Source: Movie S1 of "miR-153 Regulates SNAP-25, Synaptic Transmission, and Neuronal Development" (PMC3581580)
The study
The authors raise or lower the microRNA miR-153 and the SNARE protein SNAP-25 (two zebrafish genes, snap-25a and b) in zebrafish embryos and examine movement, motor neurons and vesicle release.

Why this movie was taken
To compare spontaneous twitching of whole embryos inside their chorions. Reagents were injected at the one-cell stage; MO means antisense morpholino (knockdown). Greyscale, no fluorescent marker. After a title card, labelled clips run one after another (movie time): at 24 hpf, non-injected control (NIC, 0:00-0:11), miR-153 (0:11), miR-153 MO (0:22), snap-25a,b MO (0:33), snap-25a,b mRNA (0:42), miR-153 + snap-25a,b mRNA (0:52), miR-153 MO + snap-25a,b MO (1:02); at 28 hpf, NIC (1:12), botulinum neurotoxin A (BoNT, a protease that cuts SNAP-25) with dye injection (1:22), BoNT + miR-153 MO (1:33), BoNT + snap-25a,b mRNA (1:42-1:52). BoNT was given at 27 hpf for 30 min, then 1 h recovery. The 24 hpf groups were each filmed for one minute but their clips last about 10 s, so playback is probably sped up (not stated). No scale given.

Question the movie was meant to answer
Does the frequency of spontaneous embryo movement differ between treatments, and how do combined treatments compare with single ones?

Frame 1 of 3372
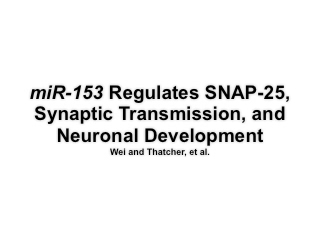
The system is the young motor circuit of the zebrafish embryo, which makes the trunk twitch and coil inside the chorion about a day after fertilization. From other work, pacemaker-like spinal interneurons and primary motor neurons, coupled largely by gap junctions, fire rhythmic bursts without needing the brain. Motor axons then release acetylcholine onto trunk muscle. That release requires SNAP-25, which zippers with syntaxin on the axon membrane and synaptobrevin on the vesicle to drive fusion. Each coil therefore reports both spinal rhythm and successful transmission to muscle.

miR-153 is proposed to repress snap-25 transcripts and so limit SNAP-25 supply. If so, extra miR-153 should mimic snap-25a,b knockdown, blocking miR-153 should mimic added snap-25 mRNA, and paired treatments should offset each other. BoNT tests the protein directly and acutely by cutting SNAP-25 after the circuit has formed. The one-cell injections could instead change movement through motor neuron development, which twitch counts alone cannot separate from altered release.

No embryo is visible yet: this frame is a title card naming miR-153, SNAP-25 and synaptic transmission. It states the authors' conclusion but gives no evidence of movement, so the 24 hpf non-injected controls must first set the baseline.

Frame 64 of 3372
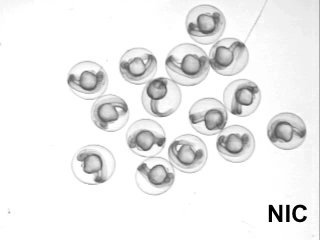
Fifteen non-injected control embryos now provide the baseline animals, with SNAP-25 and miR-153 at their normal levels. Each has a distinct head, a round yolk and a tail that has grown free of the yolk, so the muscle-bearing trunk can bend in the fluid inside its intact chorion. From other work, primary motor axons already contact trunk muscle at this age, and coiling has slowed from its peak of about one per second near 19 hpf to a bend every several seconds. If these controls follow that pattern, twitching has room to rise or fall with treatment.

The tails lie in different postures, from wrapped around the yolk to sweeping along the chorion wall. A bent tail is not proof of a contraction, because a body this long must curve to fit and the embryos lie at different angles. No twitch can be scored until later frames show a trunk changing shape.

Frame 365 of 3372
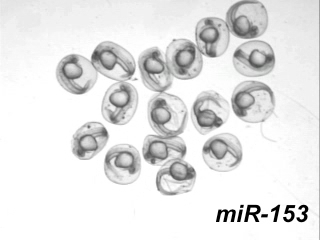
The control motor circuits are firing intermittently: five of the fifteen embryos take up new postures during their clip, while the other ten stay as they began. One swings its tail to a new angle at the very start. A second turns its yolk and tail over about a third of the way through, a third rolls soon after, and two more turn almost together late on. Each makes one turn of about half a second to one second of playback and then rests, which probably reflects a brief spinal burst that drove one-sided trunk contraction and pushed the body round inside the chorion. No embryo is seen to coil and relax back to its starting posture, although a very quick coil could still be missed. This low baseline leaves ample room for an increase.

Sixteen embryos given extra miR-153 now replace them. Their heads and free tails look comparable to controls, so gross body formation has not failed, though motor axons and synapses cannot be judged. Many of their chorions are misshapen and contain specks, probably from the injection puncture. Uninjected controls do not account for that handling. Whether these embryos coil less or more cannot be read from their opening posture.

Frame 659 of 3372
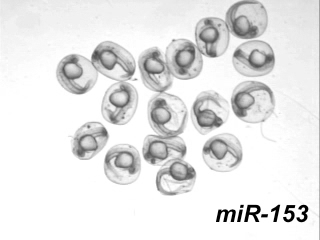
Embryos with extra miR-153 are nearly motionless: none of the sixteen takes up a new posture, whereas five of fifteen controls did. One embryo makes a single slight flexion, its trunk bulging inward where it leaves the yolk and returning within about half a second of playback, while its head and yolk stay put. Its motor circuit and muscle can therefore probably still produce a weak bend.

This is the direction expected if miR-153 lowers SNAP-25. Motor terminals would then fuse fewer vesicles and release too little acetylcholine for a full coil. The spinal rhythm could persist unseen, since from other work single coils rely mainly on gap junctions rather than chemical synapses (PMC8492062). Stillness alone cannot separate that from a quiet spinal circuit, poorly grown motor axons or weakly responsive muscle.

The tissues stay translucent and the bodies intact, so death is an unlikely explanation. Injection injury remains possible; if the miR-153 MO embryos, injected at the same stage, move vigorously, handling alone would be a poor explanation.

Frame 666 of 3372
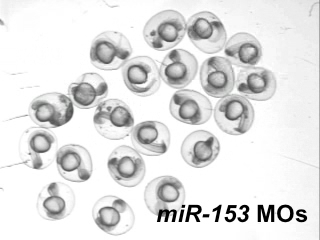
Embryos with miR-153 blocked now replace the still miR-153 group, so this change is a new set of animals and not a movement. In these roughly twenty-one embryos the morpholino should bind miR-153 and free snap-25 transcripts from repression. If SNAP-25 supply normally limits fusion, motor terminals should release more acetylcholine and more spinal bursts should end in a visible coil.

Most embryos have a distinct head, rounded yolk and trunk, so body formation has broadly succeeded. Many show a short, blunt end beside the yolk where the previous group showed a long tail. This may be a head or tail seen end-on, a bent trunk or slightly slower growth; one posture cannot decide. One embryo is packed with dark, granular material, possibly damaged tissue, and should be judged cautiously.

Their chorions are mostly rounder than those of the miR-153 group, making them an imperfect handling control. Twitching cannot yet be scored.

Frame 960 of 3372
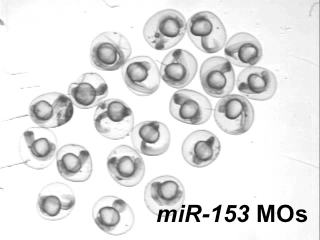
Embryos with miR-153 blocked are coiling often: fourteen of twenty-one move, against five of fifteen controls and no full turns in sixteen with extra miR-153. Thirteen take up new postures and one twitches and settles back close to where it began. Several move more than once, giving at least eighteen separate bouts, and one embryo swings its tail through a series of positions around the yolk. Starts are spread through the clip with rests between, so each spinal circuit is probably firing its own bursts; a jolt to the dish would have moved them together. The embryo beside dark, granular material is among the early movers, so its motor circuit works.

This fits freed snap-25 transcripts supplying more SNAP-25, so that motor terminals release more acetylcholine and more bursts, or stronger ones, bend the trunk. More active spinal neurons or altered motor axon growth could look the same. The rise over controls is suggestive in a sample this small, but the contrast with extra miR-153 is clear and makes injection handling alone a poor explanation for that stillness.

In at least two embryos a short, blunt end unfurled into a long curved tail, so there posture, rather than slow growth, explains the earlier appearance.

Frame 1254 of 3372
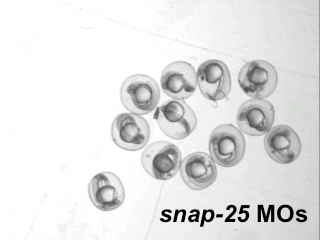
Embryos with snap-25a and b knocked down now replace the miR-153 MO group, and they coil little: of twelve, one shifts its trunk and tail near the end of the clip and is still moving as it closes, while the other eleven hold still throughout. Gradual sharpening of the bodies early in the clip is refocusing, not movement.

This resembles the stillness with extra miR-153 and contrasts with the frequent turning when miR-153 was blocked, as expected if miR-153 acts by limiting SNAP-25. With less SNAP-25, motor terminals probably form fewer SNARE complexes and release too little acetylcholine for most bursts to bend the trunk. The one late mover shows that at least one embryo's circuit and muscle still work, perhaps on SNAP-25 left by incomplete knockdown.

Heads, yolks and long tails have formed, so gross failure of development is unlikely to explain the quiet. Matching stillness does not prove a shared pathway, since poor motor axon growth or morpholino side effects could also reduce coiling; the mRNA and combined treatments test that link better.

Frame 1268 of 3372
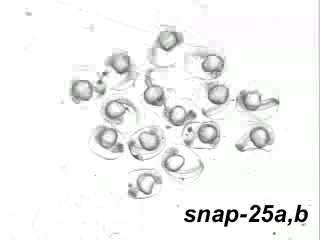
Embryos injected with snap-25a,b mRNA now replace the knockdown group, whose single late mover was still turning when its clip ended; the new postures are a change of animals and not movement. In these fifteen embryos the injected message should raise SNAP-25 directly, without altering miR-153's other targets. If SNAP-25 supply is what limits fusion at motor terminals, this alone should reproduce the frequent coiling seen when miR-153 was blocked. If syntaxin, synaptobrevin or another step is limiting, extra SNAP-25 should add little.

Yolks are rounded, and several embryos show a head or a long free tail, so body formation has broadly succeeded. Because mRNA injected at the one-cell stage spreads through most cells, any rise in coiling could also come from effects on neuron growth, not only on release. The chorions look broken or missing because image compression has erased faint edges, so hatching cannot be inferred. Twitching cannot yet be scored.

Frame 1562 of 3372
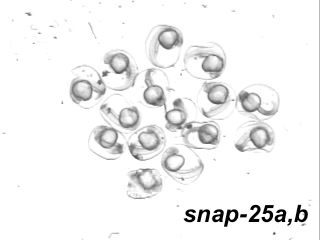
Embryos given extra snap-25a,b are coiling: eight of fifteen move, six of them turning or swinging their tails into new postures and two twitching briefly and settling back near where they began. One brief twitch comes first, then one full turn. Three more turns and the second brief twitch follow within about two seconds of playback, and two last turns come near the end. Long rests between bouts fit separate spinal bursts, each driving a short trunk contraction. Several of the mid-clip movers lie in touching chorions, however, so one embryo's coil may jostle its neighbour.

This is more movement than with extra miR-153 or snap-25a,b knockdown, so these injected embryos' circuits and muscles work. It is only modestly above the controls, five of fifteen, a gap that small groups cannot distinguish from chance, and somewhat below miR-153 MO, fourteen of twenty-one. Added SNAP-25 may raise release slightly, or its partners or the spinal rhythm may set the limit. miR-153 MO could also free other targets: in rat neurons miR-153 represses Vamp2, Stx1a and Syt1 as well as Snap25 (PMC7137307), so freeing the whole set could raise release more than SNAP-25 alone. The combined miR-153 plus mRNA group will test rescue more directly.

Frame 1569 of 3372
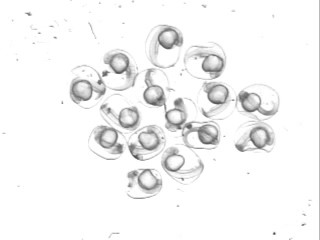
One embryo with extra snap-25a,b finishes a coil: at the edge of the group, its yolk and body were smeared a moment ago while its neighbours were sharp, and it now rests in a new posture with a crisp round yolk and a distinct trunk. The other fourteen hold still, so a local burst probably drove it, with motor terminals releasing enough acetylcholine to contract the trunk before the muscle relaxed.

The whole turn, which began just before this interval, lasted about eighteen frames, or 0.6 seconds of playback, and most earlier turns lasted 0.5 to 1.2 seconds. From other work, a single coil takes hundreds of milliseconds to about one second (PMC8492062). If a minute had been squeezed into ten seconds, this turn would have lasted nearly four seconds. So either each visible turn is a short series of coils, or the clip plays closer to real speed than its length suggests.

This embryo is one of the two late movers already counted, so the tally stays at eight of fifteen and the comparison with controls is unchanged. The label has gone, but these are the same animals.

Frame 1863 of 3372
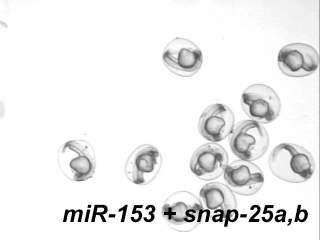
Adding snap-25a,b mRNA alongside miR-153 gives at least some embryos working coils: two of these twelve new animals clearly take up different postures, while the other ten hold still. One embryo in the cluster swings its curled tail out to a straighter position and stays there. Just after it settles, an isolated embryo rolls its yolk and tail around, is caught blurred in mid-turn, and then rests for the remainder of the clip. Their neighbours did not turn, so each probably fired its own spinal burst and released enough acetylcholine to bend the trunk.

Extra miR-153 alone gave no full turn in sixteen, so the direction fits rescue by replaced SNAP-25. That would work best if the injected message lacks miR-153's binding sites, which the movie cannot show. The rescue looks partial at most: controls reached five of fifteen and mRNA alone eight of fifteen. Two movers could also be chance or a weaker miR-153 dose. miR-153's other targets, if still repressed, could also hold release down despite added SNAP-25.

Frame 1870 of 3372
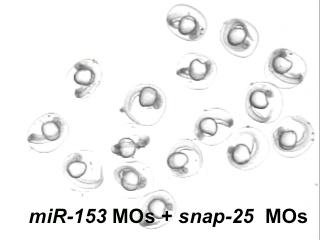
Embryos with both miR-153 and snap-25a,b knocked down now replace the miR-153 plus mRNA group, which held still in its last frames, so the new postures belong to different animals. In these sixteen embryos the two morpholinos should pull SNAP-25 in opposite directions: blocking miR-153 frees snap-25 transcripts, while the snap-25 morpholinos limit the protein made from them. If frequent coiling after miR-153 block depends on extra SNAP-25, motor terminals here should release less acetylcholine and movement should fall from fourteen of twenty-one. If coiling stays high, other miR-153 targets probably drive it, or the snap-25 knockdown is too weak.

An intermediate rate would fit offsetting SNAP-25 levels, but two independent, opposing effects could give the same result. Heads, rounded yolks and long curved tails have formed in most embryos, so the double injection has not grossly blocked development. Twitching cannot yet be scored.

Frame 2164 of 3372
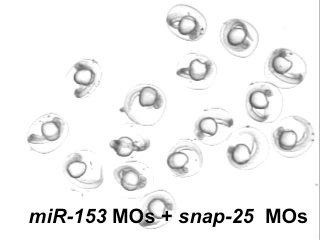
Embryos with both miR-153 and snap-25a,b knocked down coil little: two of the sixteen move, once each, while the other fourteen hold their postures. Early in the clip one embryo flicks its tail toward its yolk, then relaxes within about a second of playback to nearly its starting curve. Past the middle of the clip a second swings its tail across to the other side of its body axis, turns its head and yolk slightly, and settles. Both show that spinal circuit, motor terminals and muscle can still produce a bend.

Adding the snap-25 morpholinos has largely removed the frequent turning seen with miR-153 MO alone (fourteen of twenty-one). The group resembles snap-25a,b knockdown (one of twelve); it also falls below controls (five of fifteen), but that smaller gap could be chance. Suppression therefore seems likelier than a simple return to baseline. That fits SNAP-25 acting downstream of miR-153. However, if coiling requires SNAP-25-driven release, its loss would mask extra spinal activity from any miR-153 target. A double morpholino dose could also depress movement.

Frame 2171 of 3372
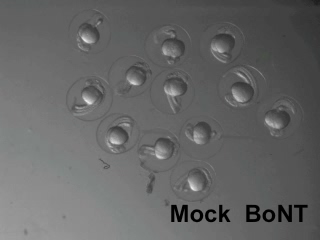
Twelve 28 hpf embryos now replace the double-knockdown group, which held still in its last frames, so the new postures belong to different animals. They are the baseline for cutting SNAP-25 acutely, after motor axons have reached muscle. The label reads "Mock BoNT" while the background calls them non-injected. If they were mock-treated without toxin they also control for handling; if untouched, they do not.

With SNAP-25 uncut, motor terminals should still turn spinal bursts into coils. From other work, BoNT/A clips nine residues from the SNAP-25 C-terminus, so SNARE complexes can still assemble but drive fusion poorly. Spontaneous coiling also wanes by this age as touch responses and swimming mature, so the toxin groups must be judged against these animals, not the 24 hpf controls.

Heads, rounded yolks and free tails lie within intact, round chorions, leaving room to coil. No embryo has moved yet, but too little time has passed to score twitching.

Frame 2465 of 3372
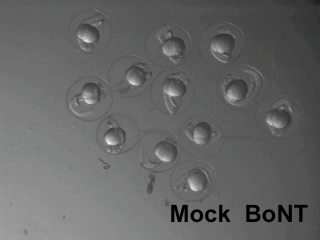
The 28 hpf control motor circuits are still driving coils: six of twelve embryos move. One rolls its head, yolk and tail early in an extended bout, then rests for the second half of the clip. Another twitches twice, early and then before the midpoint, each time settling back near its starting posture. A third turns midway and keeps reorienting. A fourth later swings its tail from straight out to curled along its chorion, and two neighbouring embryos begin to turn near the end. Two others rotate slowly and steadily through the whole clip; this lacks the sudden start and stop of a contraction and is probably passive settling.

Staggered starts and rests fit separate spinal bursts, with uncut SNAP-25 letting motor terminals release enough acetylcholine to bend the trunk. The two late movers lie side by side but start at different moments while the rest hold still, so a jolt to the dish is unlikely.

The waning I expected by this age has not removed coiling, so there is room to see toxin suppress it. However, comparing this count with the 24 hpf controls (five of fifteen) is unsafe, because the playback speed of the 28 hpf clips is unknown.

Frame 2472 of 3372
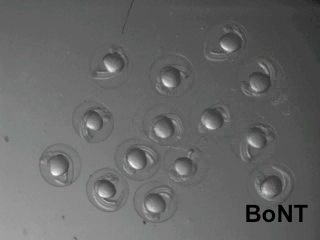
Embryos treated with BoNT now replace the 28 hpf controls, so the new postures belong to different animals and are not coils. In these fourteen embryos the toxin should have cut SNAP-25 in terminals that already contact muscle. From other work, BoNT/A binds SV2 and gangliosides at nerve endings, is taken up with recycling vesicles, and releases its protease into the cytosol. Stillness here would therefore point to failed transmitter release more directly than the one-cell injections, which could also alter axon growth.

Heads, rounded yolks and long, smoothly curved tails have formed much as in controls, as expected of bodies built before the toxin arrived at 27 hpf. How much SNAP-25 is cut, and in which neurons, cannot be seen. Central synapses may be affected too, and the gap-junction-driven rhythm could continue unseen. Controls moved in at least six of twelve, so a clear drop would be detectable; twitching cannot yet be scored.

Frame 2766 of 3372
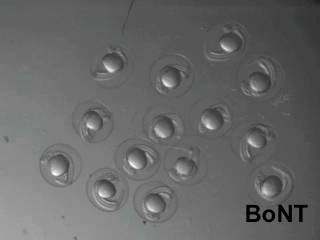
BoNT has silenced the trunk: none of the fourteen embryos makes a detectable twitch, and twelve hold the same head, yolk and tail posture throughout. Two rotate very slowly and steadily, with no sudden start or stop. Two 28 hpf controls rotated in the same way, so this is probably passive settling rather than a weak contraction. Six of twelve controls coiled, several with large tail swings. Bodies stay intact with smooth yolks, so death is unlikely.

The toxin has probably cut enough SNAP-25 that spinal bursts no longer release the acetylcholine needed to bend the trunk. Because the toxin came only at 27 hpf, early failure of motor axon growth is a poorer explanation here than for the quiet one-cell-stage groups. Stillness cannot place the block, however: from other work, glutamate synapses join the spinal circuit as coiling matures (PMC4179717), so central release may have failed too. Injection stress remains possible if the controls were untouched. Movement restored by miR-153 MO or snap-25a,b mRNA would argue against handling.

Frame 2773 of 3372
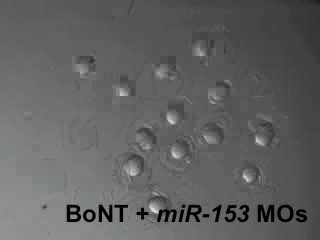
Embryos with miR-153 blocked before BoNT treatment now replace the BoNT-only group, so the new positions belong to different animals and are not coils. In these thirteen embryos the morpholinos, if injected at the one-cell stage like the other reagents, should have freed snap-25 transcripts for a day, so the toxin would meet a larger SNAP-25 pool. If enough SNAP-25 escapes cutting, motor terminals could again release the acetylcholine needed to bend the trunk. Two things work against this. BoNT is an enzyme that cuts one SNAP-25 after another, so it could consume the surplus. From other work, the shortened SNAP-25 that BoNT/A leaves can itself block SNARE complexes, so cutting a few percent can suppress most release (PMC12548857). Rescue might therefore depend on intact SNAP-25 outcompeting the fragment.

The benchmarks are no twitches among fourteen with BoNT alone and six movers among twelve 28 hpf controls. Recovery would not prove SNAP-25 replacement, since stronger spinal drive or altered motor axons could offset partial block; the mRNA group tests that more directly. Rounded yolks are clear, but compression hides most heads and tails, so neither body condition nor twitching can be judged yet.

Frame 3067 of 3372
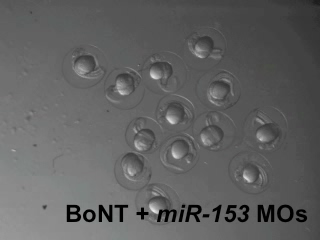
Blocking miR-153 has kept or restored coiling despite BoNT: six of thirteen embryos take up new postures, against no twitches among fourteen with toxin alone and six of twelve 28 hpf controls. One embryo rolls its yolk and moves its tail in several steps. A neighbour later swings its tail to the other side of its yolk, an embryo at the edge of the group moves repeatedly through mid-clip, and three more turn in the last third. Staggered moves among still neighbours point to separate spinal bursts that again bend the trunk.

This fits a larger SNAP-25 pool, or faster replacement, leaving enough intact protein for motor terminals to release acetylcholine in spite of the cut fragments. The possibility that toxin would consume the whole surplus now looks less likely. Toxin handling alone also poorly explains the BoNT group's stillness, since these embryos received it too. Uneven toxin dose, or stronger spinal drive from other miR-153 targets, could still contribute; snap-25a,b mRNA tests SNAP-25 more directly.

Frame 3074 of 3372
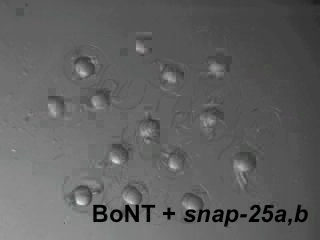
Embryos given snap-25a,b mRNA before BoNT now replace the toxin plus miR-153 MO group, so the new positions belong to different animals and are not coils. In these fourteen embryos the message raises SNAP-25 without touching miR-153's other targets. If they coil, extra SNAP-25 is enough to offset the toxin, which would strengthen that reading of the at least six movers in thirteen with miR-153 MO.

Unless the injected message encodes a cut-resistant form, the toxin can cleave its protein too, so rescue needs enough intact SNAP-25 to remain in motor terminals. The two treatments may also differ in supply: mRNA injected at the one-cell stage is diluted and degraded over a day, whereas freed snap-25 transcripts keep being made by neurons. Weaker movement here would therefore not rule out SNAP-25.

Rounded yolks and some trunks or tails are visible, but compression hides much of the rest, so twitching cannot yet be scored.

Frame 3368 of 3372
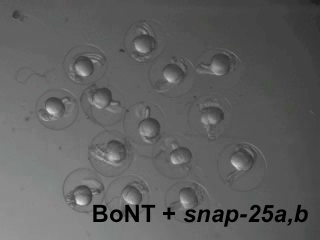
Extra snap-25a,b has kept or restored coiling despite BoNT: six of fourteen embryos move, against no twitches in fourteen with toxin alone. One embryo makes a small turn early and bends its trunk again late. Another turns soon after, settles with its tail pointing the other way along its body, then shifts again twice. The embryo at the edge of the group swings its tail midway, another rolls its yolk soon after, and two more turn later. The other eight make no twitch, so separate spinal bursts probably drive these bends.

Because the mRNA adds SNAP-25 without blocking miR-153, enough uncut protein in motor terminals to release acetylcholine is the simplest explanation. It also strengthens that reading of the miR-153 MO rescue (six of thirteen). By this count both rescues come close to the controls, six of twelve, but equal numbers of movers do not prove equal coil strength or rate. Uneven toxin dosing or restored central synapses could contribute, and only direct measurement of release could locate the rescue at the motor terminal.

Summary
Zebrafish trunk coiling depends on rhythmic spinal bursts reaching muscle through acetylcholine release, which needs SNAP-25. At 24 hpf, five of fifteen control embryos turned, once each (0:00-0:11), but none of sixteen with extra miR-153 did, apart from one slight trunk flexion (0:11-0:22). Blocking miR-153 moved fourteen of twenty-one in at least eighteen bouts (0:22-0:33). Snap-25a,b knockdown left one of twelve moving (0:33-0:42), while snap-25a,b mRNA moved eight of fifteen, two only briefly (0:42-0:52). Adding the mRNA to miR-153 brought movement in two of twelve (0:52-1:02). Double knockdown left two of sixteen moving (1:02-1:12).

At 28 hpf, six of twelve controls coiled (1:12-1:22). BoNT left no twitch among fourteen, only a slow roll in two (1:22-1:33). Coiling appeared despite toxin with miR-153 MO, six of thirteen (1:33-1:42), and with snap-25a,b mRNA, six of fourteen (1:42-1:52). Staggered turns suggest each embryo's own spinal bursts drove them. The pattern fits miR-153 limiting SNAP-25, and SNAP-25 limiting transmission.

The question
Partly. Movement clearly differs between the extremes: extra miR-153 (frames 365-659), snap-25a,b knockdown (to 1254) and BoNT (2472-2766) are quiet, whereas miR-153 MO (666-960) is active. Counting embryos that turned, controls exceed extra miR-153 (Fisher exact p about 0.02) and 28 hpf controls exceed BoNT (0.004); miR-153 MO against controls is only suggestive (0.09). Among combined treatments, snap-25 knockdown removes most of the miR-153 MO increase (1870-2164, 0.002 against miR-153 MO). Both miR-153 MO (2773-3067, 0.006) and snap-25a,b mRNA (3074-3368, 0.02) oppose the toxin. Rescue of extra miR-153 by mRNA is weak (1569-1863, 0.17), and mRNA alone is not distinguishable from controls (1268-1562, 0.5). These are single small groups, probably one dish each, so the tests are only a guide. Playback speed is uncertain: turns last about 0.5 to 1.2 seconds on screen, about as long as a real coil, so the clips may run nearer real speed than their length suggests. Coils per minute therefore remain unmeasured, and movement cannot locate the change at motor terminals.

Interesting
1. Blocking miR-153 moved two thirds of embryos, snap-25a,b mRNA about half. Other miR-153 targets may add to coiling; in rat neurons it also represses Vamp2, Stx1a and Syt1 (PMC7137307). Or injected mRNA may fade. Low confidence, because the gap could be chance. Block miR-153's sites in snap-25a,b alone with target protectors, measure SNAP-25, and count coils.

2. Double knockdown fell to the level of snap-25a,b knockdown, with no sign of the miR-153 MO increase. SNAP-25 may be a bottleneck that masks any extra spinal drive. Moderate confidence in the drop, low in the cause, since morpholino dose also rose. Record motor neuron bursts and muscle endplate currents, with dose-matched control morpholinos.

3. Two 28 hpf controls and two BoNT embryos rolled slowly and steadily, without the sudden start of a coil. A roll that persists under toxin probably does not need SNAP-25-driven release and may be passive settling in the chorion, so slow changes should be scored apart from twitches. Low confidence in the cause. Compare with a muscle paralytic or an acetylcholine receptor mutant, randomize starting orientation, and track body angle over time.

